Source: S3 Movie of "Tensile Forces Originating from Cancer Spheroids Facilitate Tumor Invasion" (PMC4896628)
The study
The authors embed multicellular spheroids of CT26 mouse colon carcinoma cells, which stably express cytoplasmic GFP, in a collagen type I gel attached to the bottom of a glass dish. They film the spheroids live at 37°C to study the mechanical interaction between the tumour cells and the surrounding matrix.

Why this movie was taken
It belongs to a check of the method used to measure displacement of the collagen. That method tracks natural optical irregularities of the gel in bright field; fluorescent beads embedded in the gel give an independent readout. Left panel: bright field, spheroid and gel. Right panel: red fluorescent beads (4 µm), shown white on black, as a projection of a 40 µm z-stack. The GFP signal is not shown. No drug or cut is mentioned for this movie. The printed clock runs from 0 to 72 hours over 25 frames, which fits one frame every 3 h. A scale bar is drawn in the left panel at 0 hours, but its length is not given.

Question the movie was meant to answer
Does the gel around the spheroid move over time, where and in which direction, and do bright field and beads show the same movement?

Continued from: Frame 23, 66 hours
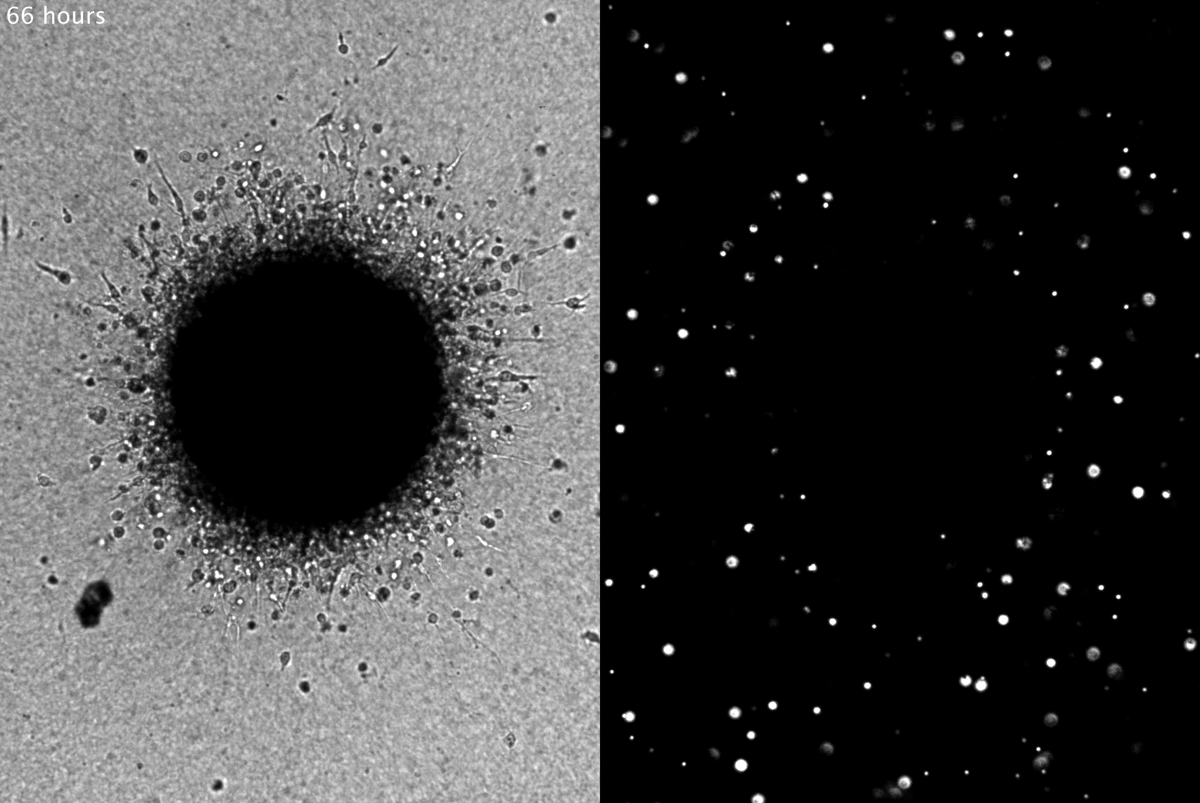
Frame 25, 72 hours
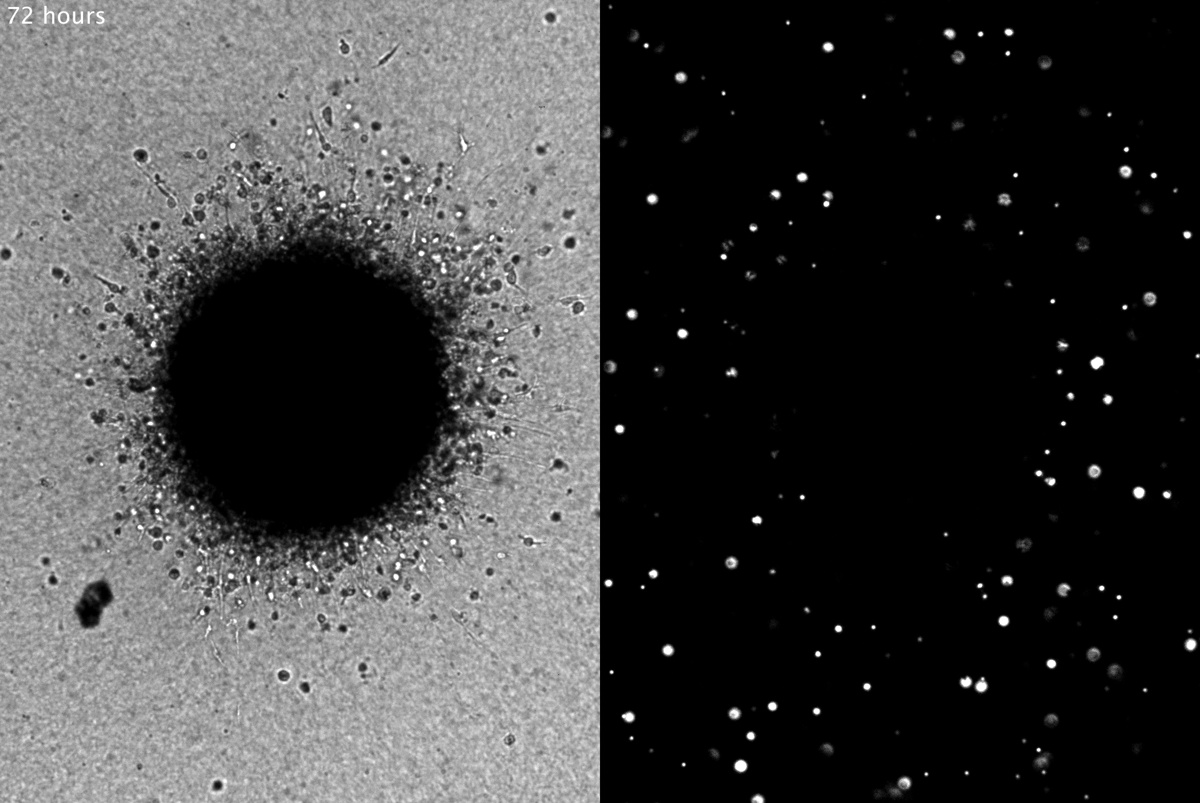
The outer collagen keeps easing outward while cells go on reworking the invasive zone. Distant beads on all sides, and the gel texture with them, shift outward by about a twentieth of a bead's width; added to the return since 57 hours, this gives back roughly 9% of the inward displacement, in much the same proportion on every side. A partial loss of cell traction fits such a proportionate return, and pressure from the widening mass could add to it. Most of the displacement remains, because tension persists or because fibrils have been rearranged permanently, as cell traction is known to do in other collagen gels (PMC5635002).

Within the crown, bead movement is still mixed. One or two beneath the mass appear to travel outward by more than a bead's width, whereas those at the right-hand front and lower left move inward by about one. Individual cells probably pull, push or carry beads locally, so these do not report the wider gel.

Several leaders, including those below and to the left, round up and advance little, while one at the upper right still moves outward. Rounding could reflect division, weakened adhesion or death, and would fit a weaker grip on the matrix. Fine radial streaks at the right could be aligned collagen or thin protrusions. The dark core widens by only about 2%.

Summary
The CT26 spheroid works as both a source of invading cells and a contractile body that draws in its matrix. At 0 hours it is compact, and at 3 hours it has swollen slightly without moving the gel detectably. The first single cell has left by 6 hours. By 12 hours nearby beads have shifted toward the spheroid, and by 21 hours those at the field edges clearly have too. The pull is fastest around 27–33 hours, as spindle-shaped cells form a radial crown. Cells thus travel outward as matrix travels inward, as expected if protrusions grip fibrils, probably through integrins, and contract. The creep slows after 39 hours and stops near 50, leaving outer beads about one to two bead widths inward (roughly 5–12% of the initial spheroid diameter). From about 54 hours the gel eases outward on all sides, returning roughly 9% of that displacement by 72 hours. Dispersal continues, with more rounded cells and less active leaders, while the opaque mass outgrows the original spheroid outline, probably through proliferation.

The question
Yes. The gel moves toward the spheroid from all sides, less with distance, mainly between 12 and 45 hours; it then stalls and returns slightly outward (compare 0, 12, 30, 48 and 72 hours). Displacement is somewhat larger on the right and below, through a slight drift and perhaps uneven traction. Beads inside the crown move both ways and report local handling.

Bright field and beads agree. Followed patch by patch, the gel texture gives the same direction, the same time course including the late return, and typical displacements within about 5% of the beads at most stages. Individual positions differ by about 15%, probably because the two readouts sample different depths, and texture tracking becomes unreliable close to the cells. The inert clump shares the timing but moves only about half as far as its neighbours; it may lie deeper, nearer the anchoring glass.

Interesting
1. The inward pull stalls and then partly reverses as many cells round up. Collagen and texture move outward together on every side, which is what weakening traction would produce; outward pressure from the growing mass is the main alternative. In other spheroid work, even proliferating spheroids gave no outward deformation (PMC7192581), which slightly favours relaxation. Most of the displacement remains, through residual tension or irreversible remodelling, as shown in other collagen gels (PMC5635002). The reversal is clear though small; its cause is not. A myosin inhibitor or cytochalasin at 50 and at 72 hours would show how much tension is left at each time.

2. Beads at the base of the crown start to move outward from about 30 hours, while the surrounding gel is still being drawn in, and more follow later. Cells may degrade or loosen fibrils and then push or carry beads, or the widening mass may push them. I am moderately confident of the movement, because beads dim and may be misidentified. Collagen reflection imaging with a protease inhibitor and 3D bead tracking would test this.

3. The opaque core widens beyond the original spheroid outline, and bright rounded bodies accumulate in the crown. Growth and thickening could darken the core, with or without necrosis, and the bodies could be dividing or dying cells. A companion recording of apparently the same spheroid shows its GFP fading strongly by 72 hours, through bleaching, light loss in the thick mass or failing cells. The expansion is certain; its meaning is not. EdU, caspase and propidium iodide staining of sections, with a live histone reporter, would distinguish these.

